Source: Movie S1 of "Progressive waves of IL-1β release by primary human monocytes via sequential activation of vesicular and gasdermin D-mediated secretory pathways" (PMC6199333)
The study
The authors take monocytes from human blood, stimulate them through one Toll-like receptor (LPS, TLR4) or three at once, and compare how the cells release the inflammatory cytokine IL-1β and what becomes of them.

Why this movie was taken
It is the triple-stimulation film of a set of three; the others show LPS alone and unstimulated cells. Monocytes from healthy donors, adherent to glass coverslips, were exposed at 37 °C to LPS + R848 + zymosan ("LRZ"; agonists of TLR4, TLR7/8 and TLR2). Single panel, greyscale, apparently transmitted light, 63× objective; no fluorescent marker is described for this film. The paper states one image every 3 min for up to 6 h. The file has 41 frames and no printed clock, so which part of the recording it covers is unsure. Scale bar probably 5 µm, as in the matching figure.

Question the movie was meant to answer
Does the shape or appearance of monocytes change during triple stimulation, and if so, how and when?

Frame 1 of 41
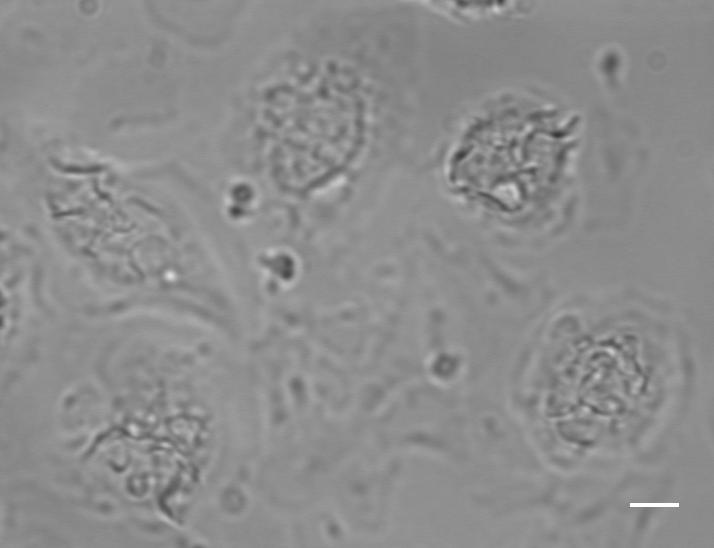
These monocytes are innate sentinels, reading microbial products through TLR4 (LPS), TLR7/8 (R848, inside endosomes) and TLR2 (zymosan, a yeast-wall particle they can also engulf). In monocytes generally, these receptors signal through NF-κB to make pro-IL-1β, a cytokine with no secretion signal. Caspase-1, activated in an inflammasome, usually matures it and can also cleave gasdermin D, whose membrane pores let IL-1β out. Human monocytes can release IL-1β after LPS alone and survive; the experiment asks whether triple stimulation instead pushes them toward a change of form, perhaps lytic death.

At this point most of the cells look intact, attached and active. Their thick, granular bodies, roughly 10–13 µm across, carry sharp folds that are probably actin-driven membrane ruffles, and several are surrounded by a thin spread skirt of lamella. The lower-left cell holds round, vacuole-like compartments, consistent with macropinocytosis or phagocytosis. The upper-middle cell differs, being evenly granular with few folds, which could mean a different activation state, a different focal height or early damage. The dense bodies of about 2–3 µm between cells fit zymosan size, but could be platelets or debris. No cell shows a clear swollen, emptied balloon. Receptor signalling and IL-1β release are not visible here.

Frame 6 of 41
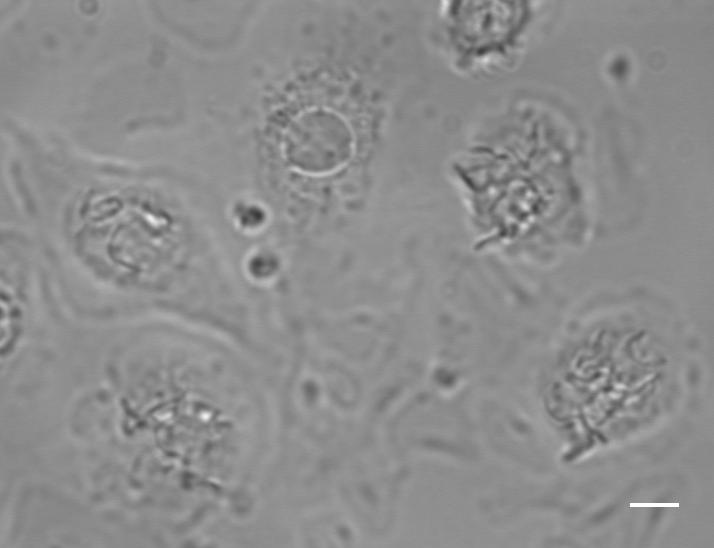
The upper-middle monocyte has probably died by lysis while its neighbours stay active. Its granular body holds through frame 2. By frame 3, within one interval (3 min if every image was kept), a sharp oval of about 7 µm, most likely the nucleus, stands out inside a thin collar of granules. It then becomes a smooth, almost perfect circle with pale contents, and the granules spread into a flat halo. A cell whose membrane has become permeable would look like this: cytosol escapes, ruffling stops, and the nucleus rounds up once the cytoskeleton no longer shapes it. Gasdermin D pores would explain it, but necroptosis or other necrosis could look the same, and a giant vacuole is not excluded. No blebbing into apoptotic bodies is seen. Frame 1's sparse folds now look more like early damage.

The other monocytes rebuild their ruffles from frame to frame, which takes ATP and working actin, and one crawls in at the top edge.

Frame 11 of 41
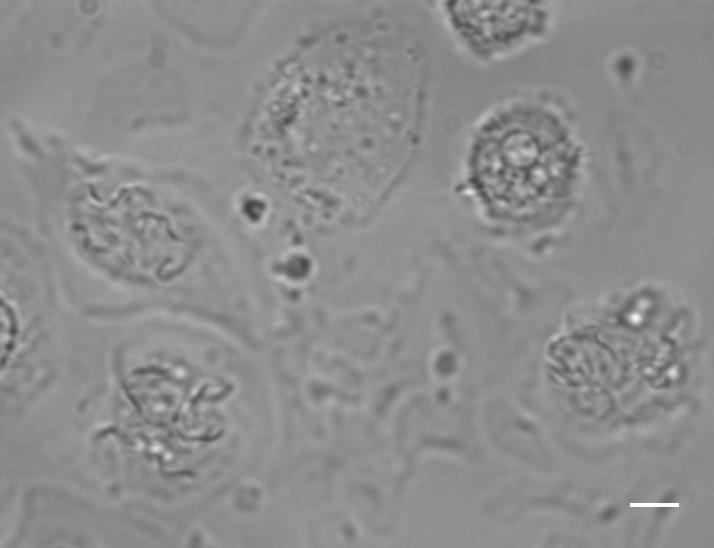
The upper-middle monocyte has gone from a rounded-up centre to a flat, inflated ghost, which strengthens the case for lytic death. Its round central body vanishes between frames 6 and 7. If that was the nucleus, as I proposed, its envelope has probably ruptured or its chromatin dispersed; a collapsing vacuole fits the abrupt loss as well, so I am less sure of that identity. The remains widen mostly by frame 9 to about 19 by 22 µm, within a smooth, curved edge. Water entering through a leaky membrane while trapped macromolecules hold it osmotically would produce such ballooning. From then on the granule clusters barely move and no ruffles return, which argues against a living cell spreading.

The upper-right monocyte ruffles through frame 10, then appears rounded and nearly fold-free in frame 11, showing vacuole-like compartments, the largest about 3.5 µm. Its cortical actin may be failing, or this may be a brief pause. The left and lower monocytes keep remodelling their folds.

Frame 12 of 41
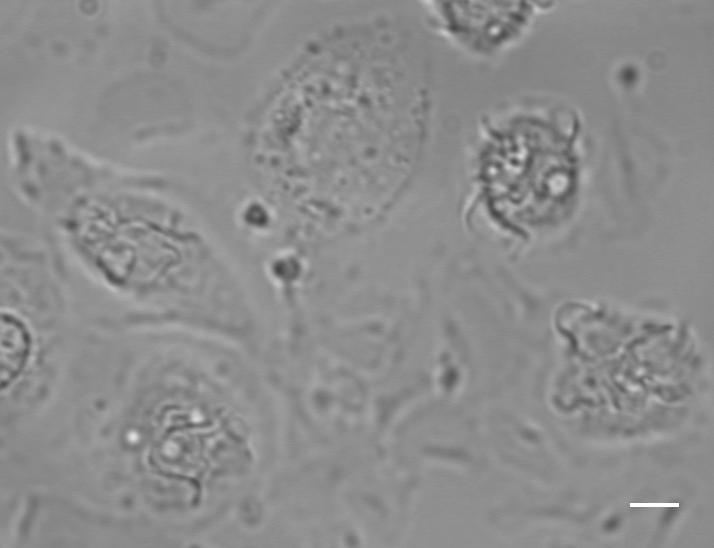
The upper-right monocyte is still alive: curved membrane folds, some several micrometres long, now project from its margin, where one frame earlier it was rounded and nearly bare. Building these takes ATP and polymerising actin, so my suggestion that its cortical actin might be failing was wrong; the rounding was a brief pause between bouts of ruffling. It still holds round, vacuole-like compartments, though I cannot match each to its predecessor.

Its living neighbours also replaced most of their folds within this one interval. In the left cell a fold now encloses a pocket of about 3 µm, possibly a macropinocytic cup, but closure and uptake are not shown. The lower-left cell draws its folds into a tighter cluster.

The ghost keeps its size and granule pattern amid this turnover, as expected if it has lost cytoskeletal activity and stopped swelling. All these cells received the same stimuli, so death so far looks asynchronous, perhaps because individual cells differ in reaching the threshold for lysis.

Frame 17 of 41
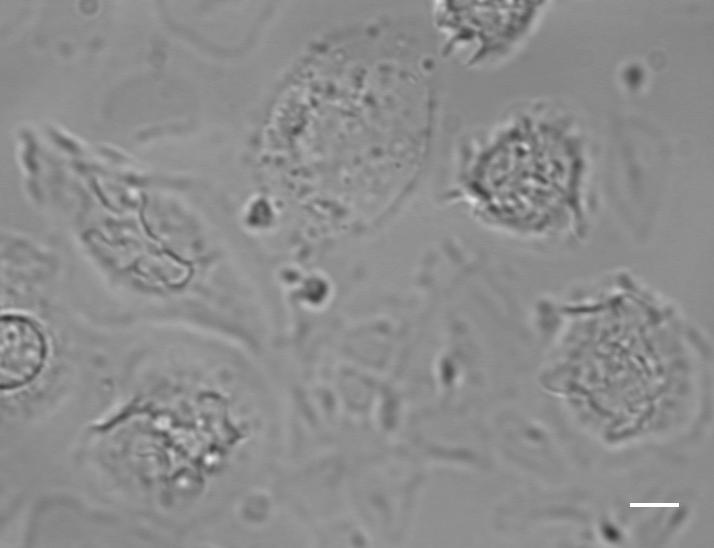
A second flat, fold-free monocyte, cut off by the left edge, comes further into view, but its condition cannot yet be read. Its round central body, outlined by a smooth, nearly circular rim about 8 µm across, was already there at frame 12. Between frames 15 and 16 that body moves about 2 µm inward while the ghost stays level with it, so the movement belongs to the cell. Around it lies a flat, faintly granular sheet. The body is probably a nucleus. It resembles the first cell's round body before it vanished, which would fit a leaky cell, but a thinly spread living monocyte with a conspicuous nucleus would look the same. Since the body shows no abrupt appearance here, it does not mark a new death.

The first ghost keeps its size and granule pattern, so its swelling really has ended. The other monocytes still rebuild their folds every interval: the left cell goes from radiating short ridges to long, winding folds, and the upper-right cell bristles with projections. Their actin and ATP supply therefore still work. One death amid active neighbours supports cell-to-cell differences in threshold, but the image cannot identify the pathway.

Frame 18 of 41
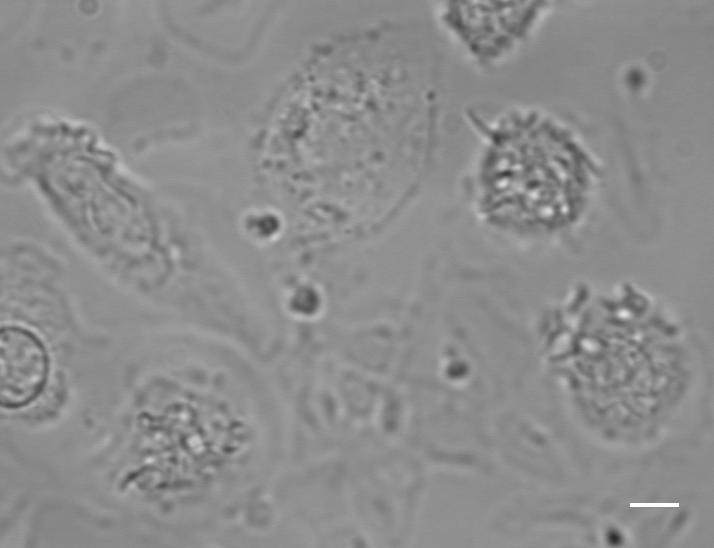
The left monocyte takes on a migratory shape. Its long, winding folds give way to a compact body about 20 µm long, with fine ruffles crowded at the end away from the ghost and a thin sheet of lamella trailing from the other. Actin assembly is probably concentrating at the ruffled end while myosin narrows the body; one interval cannot show whether the cell will travel.

The left-edge cell still holds its sharp round body, which moves about 1.2 µm more than the ghost and debris do. The granular material around it stands out more clearly, with a bulge beside the body. Movement within a living, thinly spread cell would fit, and so would flow of cytoplasm in a leaky one, so its condition remains open.

The lower-right monocyte replaces long ridges with stubby projections, and the upper-right cell extends a straight process of about 4 µm, so their actin remains active. The ghost is unchanged.

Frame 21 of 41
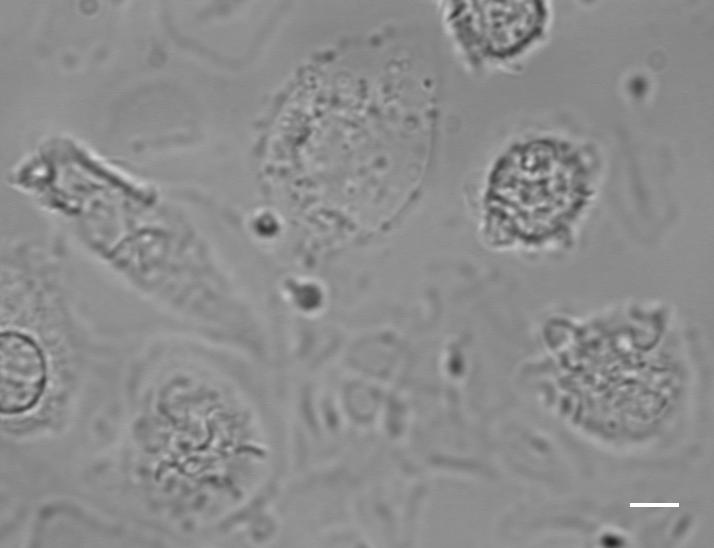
The living monocytes are probably sampling fluid through short-lived membrane cups. The lower-right cell raises a closed-looking ring at its margin in frame 19, replaces it with a broad fold, then forms a loop about 3 µm across and a separate open cup by frame 21. This fits macropinocytic ruffling, which LPS induces in macrophages (PMC12702681), but no cup can be followed into a vacuole.

The left monocyte stays polarised, its ruffles merging into a straight ridge about 11 µm long. Neither end advances appreciably, so the migratory shape has not yet become travel. The upper-right cell extends and withdraws thin processes, then rounds up, probably another pause.

The left-edge cell loses its bulge, and its granules now lie in a flat, even halo around the persistent round body. That body rocks back and forth by about 1 µm between frames while the ghost holds still, so its surroundings remain fluid or are being moved. A halo this even would suit a leaky cell, but the body has shown no breakdown and the cell may simply be spread thin. The ghost remains inert.

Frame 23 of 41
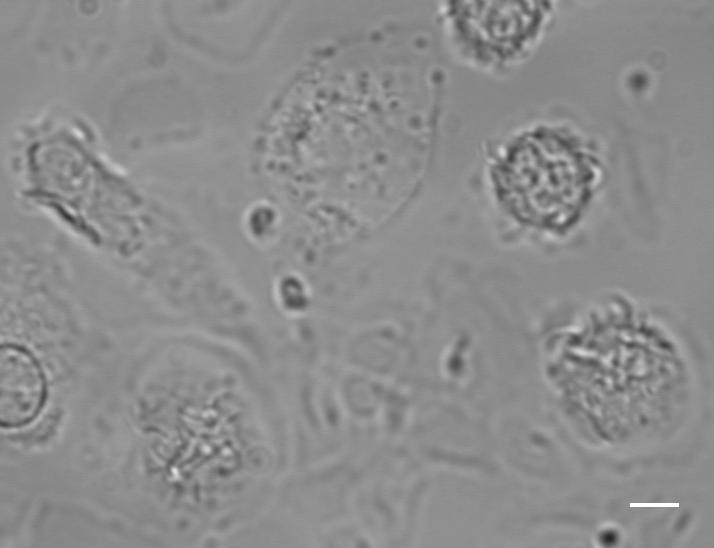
The left-edge monocyte's round body moves through its cell. It shifts about 1.8 µm, mostly by frame 22, although the ghost and debris drift slightly the opposite way in that interval, so stage drift cannot explain it. A granular bulge reappears beside the body in frame 22 and persists. A thinly spread living cell with a conspicuous nucleus or large vacuole fits this well, although passive movement in a leaky cell is possible.

The left monocyte switches its main ruffle to the opposite flank: the straight ridge breaks into winding folds, then a new one about 8 µm long forms. Actin assembly probably relocates along the membrane, still without net travel. The lower-right cell loses both cups within one interval, briefly raises a straight process, then makes short folds. No large vacuole is evident afterward, so the cups may have collapsed without uptake. The upper-right cell stays rounded but grows fresh projections, so it remains active.

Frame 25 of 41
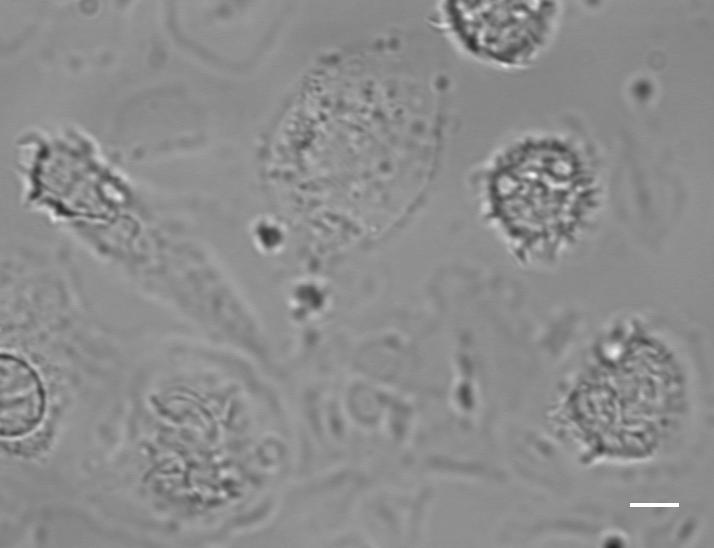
The living monocytes may be gaining fluid- or particle-filled compartments while they keep ruffling. By frame 25 the upper-right cell holds two round, clear bodies about 2 µm across and bristles with short projections, so its rounding was another pause. Similar bodies appear in the left cell and at the lower-right cell's margin. Macropinosomes or phagosomes fit, but no cup is seen closing, and a small focus shift could have revealed existing compartments.

The left cell draws its thick body together behind ruffles crowded at one end, while the sheet behind it narrows into a tail nearly 20 µm long. Myosin-driven contraction with a still-attached rear would produce this shape; the ruffled end still does not advance.

The ghost, loose debris and left-edge round body all shift roughly 1 µm together, so drift explains most of that body's movement in this interval, unlike the last one. Its round outline persists and its granular bulge stays beside it, so this cell's fate remains open. The ghost stays inert.

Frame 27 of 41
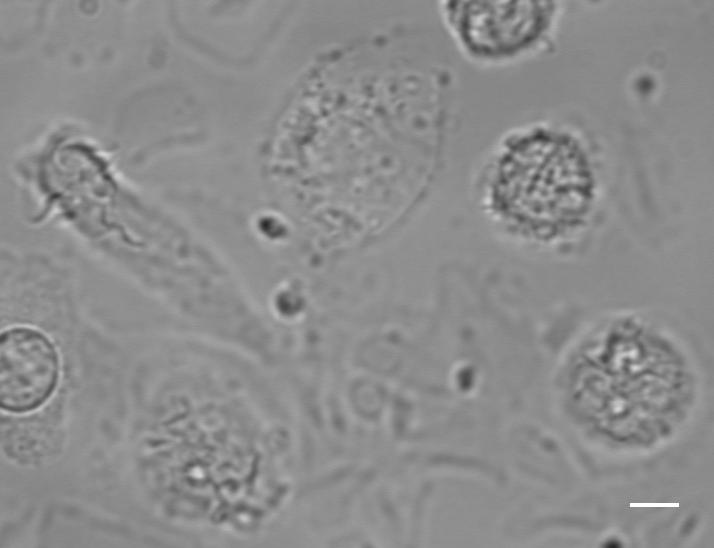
The left-edge monocyte's round body moves within its cell, and it now looks more like a nucleus than a vacuole: about 9 µm across, with a sharp rim and mottled contents that could be chromatin. It shifts roughly 3 µm, mostly in the last interval, while the ghost and nearby debris move 1 µm or less, so drift cannot explain this step. Its granules redistribute into a bulge on the side it leaves. Active cytoskeletal forces could do this, but so could flow inside a leaky cell, so its fate stays open.

The left monocyte pushes its ruffled end out nearly 2 µm into a broad, angular front, then withdraws it, so protrusion works but is not consolidated into travel. The upper-right cell becomes compact with short projections and its two clear bodies are no longer visible, which weakens my suggestion that compartments were accumulating. The lower-right cell flattens on one side, then raises new folds there around a clear pocket, possibly another cup. The ghost remains inert.

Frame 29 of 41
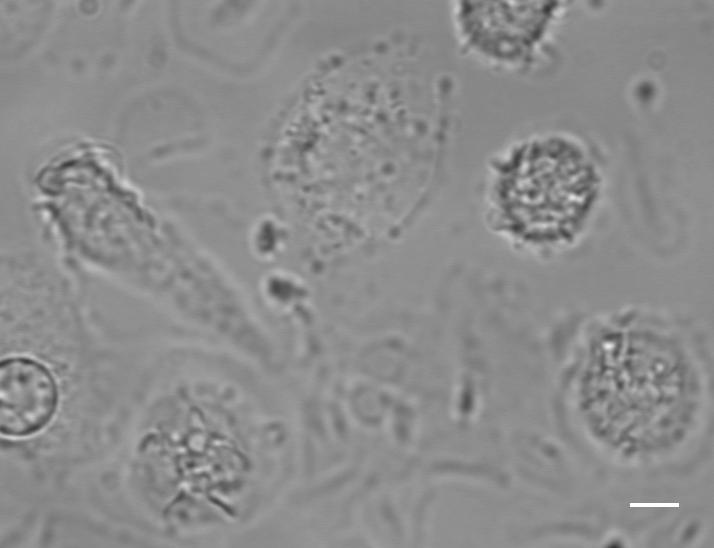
The left-edge monocyte's probable nucleus reverses course, moving back toward the granular bulge in two similar steps of about 1–1.5 µm. The ghost and debris drift the same way by roughly 0.8 µm in total, so about 2 µm is the body's own motion. The bulge largely disappears as the body arrives, as if the two share a confined space and displace each other. Active positioning or flow in a leaky cell would both fit. The dark clumps inside it stand out more clearly, which favours chromatin over a vacuole.

The lower-right monocyte throws out an angular process in frame 28, then becomes round, evenly granular and nearly fold-free. The upper-middle cell looked like this before it lysed, but other cells have recovered from similar pauses.

The left cell draws in its ruffles, then rebuilds a broad ruffled cap without advancing. The lower-left cell exchanges winding folds for ridges radiating around a clear compartment. The ghost's right rim now looks like a beaded strand, possibly passive membrane breakdown, though focus could contribute.

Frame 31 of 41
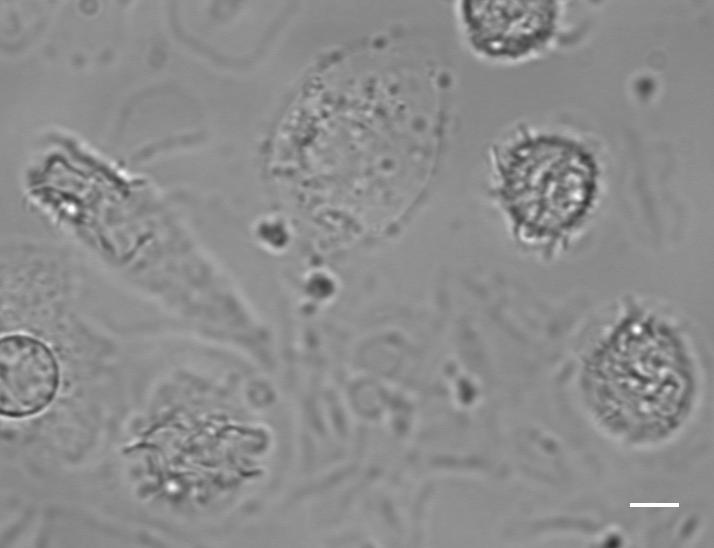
The lower-right monocyte recovers, so its smooth, granular appearance at frame 29 was another pause and not the start of lysis. Broad ruffles cover it within one interval, then its body tightens from about 13 to 11 µm across under short, winding folds. Actin assembly followed by myosin-driven cortical contraction would probably produce this sequence. A quiet surface alone is clearly a poor predictor of death here.

The left monocyte replaces its ruffled cap with long ridges along both flanks, while its tail stays anchored and its front gains less than 1 µm, so it remains polarised without travelling. The lower-left cell gathers its folds to one side, and the upper-right cell raises straight projections.

The left-edge cell's probable nucleus shifts about 2 µm toward the left monocyte, well beyond the ghost's slight drift; its granular surroundings persist, leaving viability unresolved. The ghost stays inert, but its beaded rim now looks thinner and more continuous, which weakens my suggestion of membrane breakdown and favours a focus effect.

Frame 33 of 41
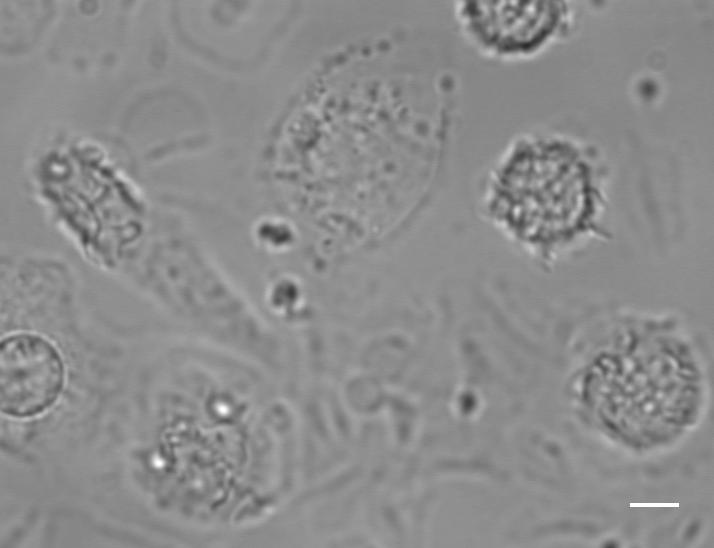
The lower-left monocyte rapidly gathers its surface into a compact, granular centre, probably by dismantling ruffles and contracting its cortex. It raises long, curved folds in frame 32, then loses most of them within one interval, while its thin lamella stays spread. Two highly refractile round bodies, about 2 µm across, now flank the centre. They could be zymosan in or on the cell, or fluid-filled compartments; no engulfment is seen.

The left monocyte also shortens its thick body, replacing ridges with compact folds and drawing its front back about 1 µm, while the tail stays anchored. A dense particle moves roughly 3.5 µm toward that tail in two similar steps, while the ghost hardly shifts. The cell may be pulling it through an unseen process, but free drift is possible.

The lower-right cell briefly raises a looped fold, then rounds into another nearly fold-free pause. The left-edge cell's probable nucleus moves no more than the drift, leaving viability unresolved. No new lysis is evident.

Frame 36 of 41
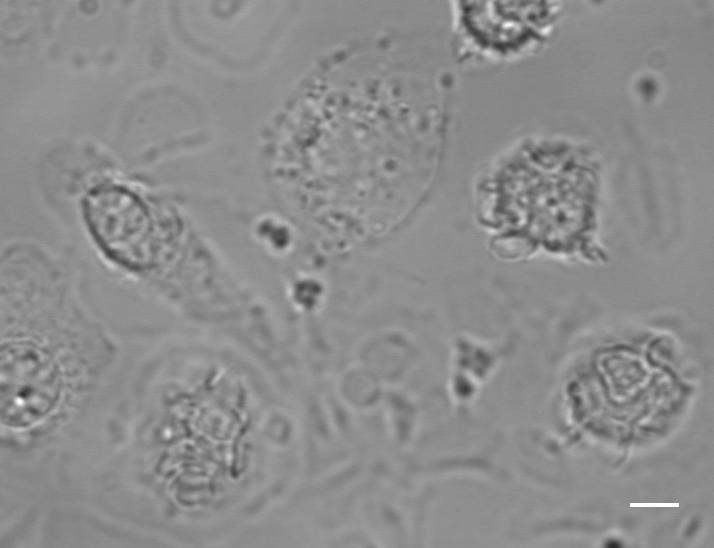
The left monocyte may be starting to lyse, in a sequence like the upper-middle cell's. It stretches its ruffles into straight projections in frame 34, loses most of them by frame 35, and by frame 36 shows a sharply rimmed oval of about 9 by 6 µm, probably the nucleus, with granules beside it and a faint, flat sheet around it. Loss of cortical actin and escaping cytosol would unmask a nucleus this way. A living cell flattening could look similar, and other cells have recovered from smooth pauses, so the test is whether ruffles return.

The left-edge cell's probable nucleus becomes coarsely clumped, perhaps from chromatin condensation or a focus change, while its granular sheet shows a clearer, pointed margin; its fate stays unresolved.

The upper-right cell raises a smooth, rounded protrusion about 4–5 µm wide, either a bleb or a folded ruffle. The lower-right cell rebuilds winding folds. The lower-left cell loses its conspicuous refractile bodies, weakening the zymosan reading, and the dense particle moves back from the left cell's tail, weakening towing.

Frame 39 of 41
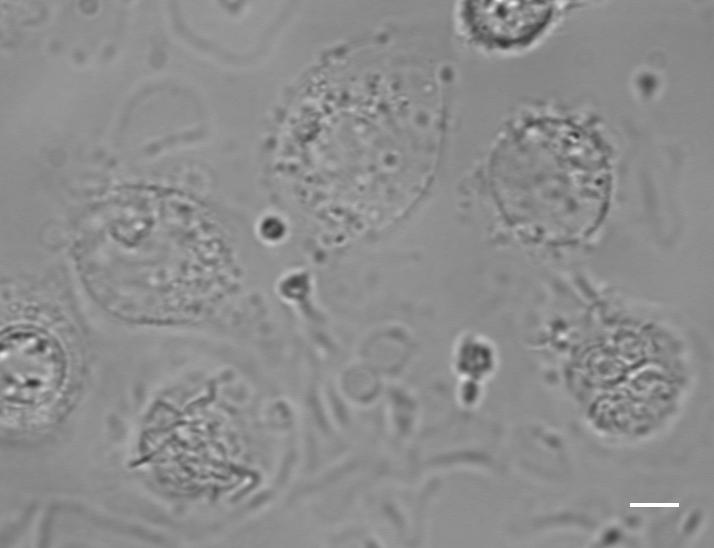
The left monocyte has most likely lysed. The ruffles I was watching for do not return: its nucleus-like oval disappears by frame 37, and the body opens into a pale, flat oval about 17 by 14 µm with a thin, smooth edge, much like the first ghost. Membrane leakage followed by osmotic swelling would explain this.

The upper-right monocyte probably follows one interval later. It contracts into a compact, granular ball about 11 µm across in frame 37. By frame 38 its folds and sharp, dense outline are gone and blurred lobes surround it. By frame 39 it shows a taut, nearly circular outline of about 12.5 µm, with pale contents and granules pushed to one side. Its earlier pauses never emptied the body this way, though persistence is untested.

The left-edge cell's flat granular sheet withdraws between frames 37 and 38, leaving a narrow halo around its round nucleus with clumped chromatin. The first cell looked like this before ghosting, which strengthens the case for lysis.

Three cells thus change within two intervals, after a long stretch with no new ghost. A shared trigger or a signal from a dying neighbour could bunch them, but so could chance with so few cells.

The lower-left cell keeps rebuilding long folds, and the lower-right extends thin processes, so both remain active. The pathway remains unidentified.

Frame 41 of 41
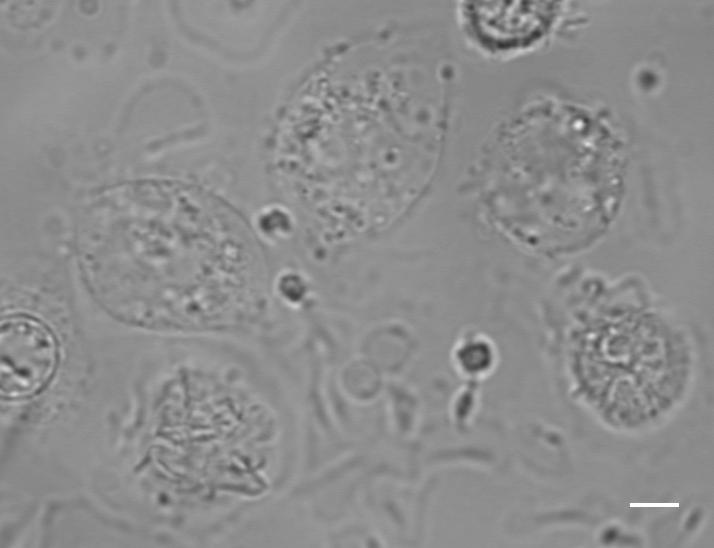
The upper-right monocyte has most likely lysed: its emptied form persists and swells from about 12.5 to 15 µm across, while no large ruffles return and its granules scatter around a pale interior. The left cell keeps inflating to about 20 by 16 µm, with a thin, smooth edge. Water drawn in by trapped macromolecules would explain both, as in the first ghost, which no longer changes size.

The left-edge cell's probable nucleus keeps the round outline it has had since it came into view, about 9 µm across, and its clumped chromatin, while its compact granular halo thins and disperses. Loss of the surrounding cytoplasm makes lysis likely, though its nucleus has not vanished.

The lower-left cell replaces its folds twice and the lower-right raises looped ruffles, so both retain working actin. Triple stimulation thus accompanies a change from ruffled cells to flat, swollen ghosts, once early and then in a late cluster, while some neighbours are spared. This fits pyroptosis, but the film shows neither gasdermin D nor IL-1β, and cannot alone attribute the change to the triple stimulus.

